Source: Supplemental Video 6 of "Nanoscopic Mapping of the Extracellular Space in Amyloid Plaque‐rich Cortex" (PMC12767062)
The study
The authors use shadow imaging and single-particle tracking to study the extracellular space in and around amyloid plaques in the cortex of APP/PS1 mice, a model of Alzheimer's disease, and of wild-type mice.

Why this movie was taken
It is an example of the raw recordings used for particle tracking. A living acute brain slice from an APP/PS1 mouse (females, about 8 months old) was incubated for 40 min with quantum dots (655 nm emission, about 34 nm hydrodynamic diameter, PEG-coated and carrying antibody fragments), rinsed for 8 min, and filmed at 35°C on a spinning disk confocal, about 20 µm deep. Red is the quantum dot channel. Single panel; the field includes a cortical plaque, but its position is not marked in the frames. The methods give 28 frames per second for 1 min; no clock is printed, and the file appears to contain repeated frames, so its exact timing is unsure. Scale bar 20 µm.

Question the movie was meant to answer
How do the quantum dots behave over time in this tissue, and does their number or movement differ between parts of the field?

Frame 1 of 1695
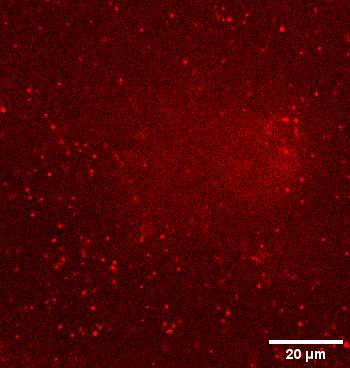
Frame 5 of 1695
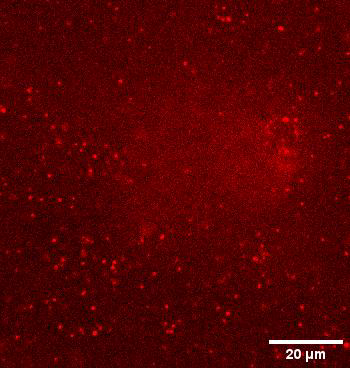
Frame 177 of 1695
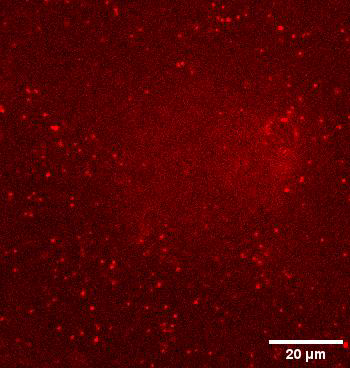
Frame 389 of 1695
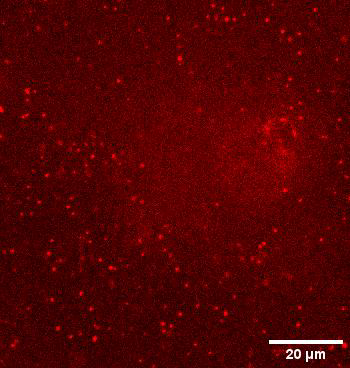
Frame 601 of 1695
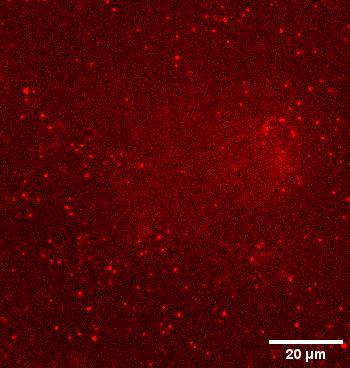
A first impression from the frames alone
The dot-poor zone has a fairly sharp lower-left border and is larger than the haze. Seen: distinct dots are abundant in the lower-left neuropil (about 2.5 per 100 µm² in my earlier count) and rare in the broad central area (about 0.3). The contrast lasts the whole movie. The sparse zone continues into tissue that is not hazy, and dots of equal brightness stand out about as well on haze as on dark neuropil. Inference: glow hiding dots is not the main cause. Either a domain larger than the visible glow admits few 34 nm particles (plaque plus altered surround, or packed somata), or loading was uneven. If the haze is the plaque, the penetration deficit would reach beyond the deposit.

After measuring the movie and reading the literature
Particle-poor patch sits mostly within the plaque glow
In one film of a brain slice from an Alzheimer's-model mouse, few antibody-sized particles are seen in a broad central patch, but the emptiest part lies mostly inside the hazy glow, and the thinner cover outside it is only at the low end of the patchiness in one normal-tissue film, so the film does not show that the plaque keeps particles out beyond its own edge.

The question is whether antibody-sized quantum dots are kept out of a zone larger than the plaque. Two needed tests cannot be run: there is no amyloid image of this field to place the plaque, and no cell image or z-stack to exclude packed cell bodies. Cause is therefore inferred, from one plaque movie.

The contrast is real. Lower-left neuropil holds 3.3 detections per 100 µm2 and the broad haze about 1.0, both steady through the movie. Glow is not hiding dots of ordinary brightness: added dots were recovered in haze at least as often as in dark neuropil. Halving the brightness of the lower-left dots would still leave twice the detections seen in the haze. Faint dots lost to compression are untested.

The claim that the zone outgrows the haze is weaker. By detections it covers 1781 µm2, only 58% hazy, but that counts a long-lived dot many times. With each site counted once it is 323 or 871 µm2, depending on threshold, and 91-100% hazy. The larger estimate beats 300 of 300 random placements and every same-size window of the single wild-type movie (largest 316 µm2). Wild-type holes 17 µm wide are just as deep, and a coarse grid shows no difference; only at 25-38 µm is this field emptier. The dark upper-left has about 0.6 of lower-left site density. A size-matched check puts it at the low end of wild-type patchiness, and slightly below it by detections relative to the field's densest window. Dots there are also dimmer, as tilt or depth would give. The lower-left edge fits a step, but nearly as well a slope several micrometres wide, and it lies within the haze skirt.

The brightest lobe is split: its left half is nearly empty, its right half as dot-rich as neuropil. Ten sites cannot tell penetrating dots from trapped ones or autofluorescent granules.

The best explanation is the paper's own: few particles are available in the plaque, here core and perhaps part of the ring, within patchy loading. The paper reports 1.18 outside, 0.88 in the ring and 0.26 in the core over 27 plaques, and Fig. 3a shows a similar hole in another field. The void fits its core-plus-ring size. A poor ring would be atypical, since ring and outside are similar there.

So the sparse zone is confirmed, its extension beyond the glow is not shown, and the main effect is published. What remains is one lopsided plaque. The decisive test is the 405 nm plaque image of this field laid over the site map, with a small dye to show cells.

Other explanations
1. Deficit reaching beyond the deposit into non-hazy tissue (first reader's strong form): about 0.15. For: un-hazy upper-left has 0.58-0.62 of lower-left site density and 0.35 of its events; its emptiest 25 µm window / field maximum is 0.22-0.29 by sites (wild type 0.21-0.44) and 0.15-0.19 by events, below the wild-type 0.22-0.33; at 38 µm 0.46-0.47 by sites, at the wild-type floor of 0.47-0.69. Against: relative to the field median it is ordinary at 38 µm (0.85-0.87 by sites, 0.74-0.76 by events; wild type 0.64-0.79 is the emptiest window) and near the floor at 25 µm (0.44-0.55 by sites, 0.35-0.39 by events; wild type 0.32-0.62 and 0.36-0.48). These windows may include some haze edge. So it is at the low end of one wild-type film, not clearly outside it.
2. Uneven loading or tilt/depth: about 0.5 as a contributor to the upper-left deficit, 0.15 as cause of the deep void. For: upper-left dots are dimmer (median 21.5 against 29.8). Against for the void: lower-left amplitudes scaled by 0.7 or 0.5 predict 2.7 or 2.1 detections, 0.97 seen; PSF 0.50 against 0.50 µm, but only 8 sites.
3. Packed somata or a vessel: about 0.15 for the void. Somata in Video 1 are about 10-20 µm by eye, which could give the 17 µm holes of wild type; several would be needed here. Cannot be tested.
4. Glow masking: under 0.05 for bright dots; faint dots not excluded.

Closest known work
Nearest, opened: PMC12767062 (source paper): same measurement, same direction, particle-poor plaque core over 27 plaques; differs in using concentric ROIs, finding the ring about as filled as outside, and not describing a broad or lopsided void. PMC10242443 (opened, passages): same kind of 655 nm quantum dots tracked in hippocampal slices; no plaques, no void map in the passages read. PMC11660520 (not opened, abstract opening only): microglia contacts differ between diffuse and cored plaques in APP/PS1; no particles. PMC7351768 (not opened, abstract opening only): changed extracellular space in synucleinopathy; no plaques. Left as new: only the lopsidedness of this one field.

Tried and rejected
Event-density void of 1781 µm2: not used as the size, because events over-count long-lived dots. Raw single-frame counts: noise gives false peaks. Negative-peak control: higher in dot-rich areas from compression ringing, so no false-positive rate. Border width: too few sites to prove a sharp edge. Coarse 22 µm grid: lowest/highest 0.29 in plaque against 0.28 in wild type, no difference, which goes against an unusual void at that coarse sampling. Wild-type comparison in 25-30 µm windows: too small for a 1440 µm2 region, so repeated at 38 µm, which moved the upper-left from ordinary to the low end. Glow masking: rejected for bright dots. Uniform dimming: insufficient for the broad haze. Fig. 3a as this movie: its panel shows a different field by eye.

